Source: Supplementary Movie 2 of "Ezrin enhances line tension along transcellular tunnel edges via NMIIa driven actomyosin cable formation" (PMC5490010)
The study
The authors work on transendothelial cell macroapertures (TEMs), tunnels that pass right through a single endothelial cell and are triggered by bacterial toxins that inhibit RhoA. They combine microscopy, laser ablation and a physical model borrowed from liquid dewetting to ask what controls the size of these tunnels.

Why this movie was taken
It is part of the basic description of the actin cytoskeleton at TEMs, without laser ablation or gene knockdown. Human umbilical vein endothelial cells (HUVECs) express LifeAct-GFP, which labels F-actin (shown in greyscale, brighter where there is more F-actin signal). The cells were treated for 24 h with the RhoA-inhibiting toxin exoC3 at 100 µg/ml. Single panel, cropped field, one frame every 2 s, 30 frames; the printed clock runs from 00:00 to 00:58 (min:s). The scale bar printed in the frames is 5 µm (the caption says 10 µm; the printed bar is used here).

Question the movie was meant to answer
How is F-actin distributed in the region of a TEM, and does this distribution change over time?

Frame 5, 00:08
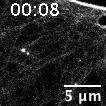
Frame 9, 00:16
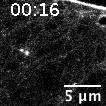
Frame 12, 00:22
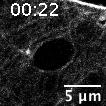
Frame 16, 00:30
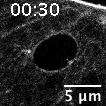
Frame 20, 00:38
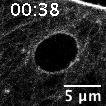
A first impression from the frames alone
Late widening is one-sided, and the edge that stays put is among the first to show an F-actin line. Seen: after 00:18 the margin-facing flank and the end nearer the old gap advance by roughly 1 µm, while the lower edge and the punctum-side end move only a few tenths. At 00:18-00:20 F-actin is already visible along parts of the lower edge, and it becomes distinct on the advancing flank later. Known: simple dewetting of a uniform film predicts symmetric widening. Inference: early rim actin, adhesion or thicker cytoplasm may pin part of the edge, or tension may be anisotropic and pull toward the closing gap. A moving edge could also look dimmer through blur.

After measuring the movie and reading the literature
New cell tunnel widens mainly on one side
In one filmed tunnel opening through a toxin-treated blood-vessel cell, widening was mainly one-sided for about 12 s, and the bright actin line seen early on part of the slower side did not predict how the edge moved and may be an older actin fibre pushed aside.

What cannot be tested here comes first. Adhesion, thickness and tension are not imaged, the opening step falls between two frames, and there is one natural opening with an actin label. The one test of the proposed cause, whether early rim F-actin goes with slow edge movement, found no relation (rho -0.32, circular-shift p 0.22; -0.07 with two frames averaged; next-step values -0.24 to +0.15). Its power is low, so pinning is unsupported rather than excluded.

The one-sided widening is real in this tunnel (1 of 1). Between 00:18 and 00:30 the upper-right end advanced 1.08 µm and the margin flank 0.82 µm, while the punctum end and lower edge moved 0.40 and 0.34 µm and the lower-left not at all, against 0.03 µm noise. Patch shifts of at most about 0.2 µm do not explain it. It is brief: later the lower edge goes out another 0.46 µm while the fast sectors stop.

The early F-actin line is only partly as described. It is present at once on parts of the lower edge (band 46 against 17), but an equally still arc lacks it, and darker cytoplasm below adds contrast.

An existing fibre offers another reading. It crosses the future footprint for nine frames at 21-29 degrees, near the hole's 30 degree axis. In the first open frame it is gone and a line of similar height lies 1.1 µm further out. Its displacement into the rim is an inference, about 45%. Against it, only a third of lost signal reappears in the rim, the same share as on the other side, and the brightness match (r 0.82) is not specific: 11 of 25 rows reach 0.5, including one overlapping the new line's position at 0.77. Loss of the fibre with new or swept-up actin is equally likely.

Other movies do not settle the matter. Four of five opened have laser cuts at one edge and widen toward the cut; total ablation is nearly even, as the paper states. The one un-ablated phase-contrast opening is one-sided by eye, without actin.

The source paper is the nearest known result: Fig. 1f uses this movie for ring build-up, and Fig. 2 shows that an edge with an intact cable stays while the cut side widens. Later work describes uneven F-actin in such cells. What remains new is small: in one natural opening, brief sidedness that reverses, at a site crossed by a fibre.

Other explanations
1. Early rim actin pins the edge (first reader). For: the line lies on part of the slow side. Against: no significant line-speed relation, still arcs without a line, lined edge advances later. About 15% as main cause.
2. The fibre broke or was lost, and new or swept-up actin made the line. For: equal one-third recovery on both sides, and an upper rim peak (39) also present by frame 10, little above its baseline of about 35. Against: similar fibre and line heights. About 45%.
3. Tension toward the closing old gap or free margin. For: fastest sector is the upper-right end, and the old gap shrinks at the same time (supplied frames). Against: single case; in ablation movies widening follows the cut. About 25% as contributor.
4. Blur dims the advancing rim. For: grey band at the upper-right edge in frame 10. Against: scatter there is close to tissue (14.5 vs 16.4), so averaging is not shown. About 30% as contributor to the contrast.
5. Whole-field drift: under 5% as main cause.
6. Thicker or more adhesive cytoplasm below: untested; lower cytoplasm is dimmer in LifeAct, which does not measure thickness.

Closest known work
PMC5490010 (source, opened): nearest. Same: this movie and ring, and one-sided widening where part of the edge keeps its cable. Differs: laser-cut mature ring. Left as new: in one natural opening, brief sidedness that later reverses, and a fibre crossing the site beforehand.
PMC10959525 (opened, passages): exoC3 leaves a loose, uneven F-actin meshwork framing F-actin-free zones; TEMs bounded by F-actin. Same: non-uniform cortex. Differs: passages read do not follow a fibre through an opening.
PMC9456121 (not opened, search hit only): actin and myosin light chain regulate fenestration size in liver endothelium; far smaller pores.
The older dewetting papers these cite were not reached.

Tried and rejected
Rim signal vs edge advance: no relation surviving circular shifts. First fibre-angle code (63 deg) mixed axes; redone with a synthetic 30 deg check returning 30.0. Angles 340-350 deg unreliable at frames 14-18 because a small projection enters the hole. Averaging blur: scatter not clearly reduced. Fibre-line brightness match as proof of identity: rejected, since 11 of 25 rows reach r >= 0.5; my first draft called the 0.77 row unrelated, but it overlaps the new line's position. Radii in s4 middle, s5 after the second cut and s8 leak or meet projections in places, so only direction is used.

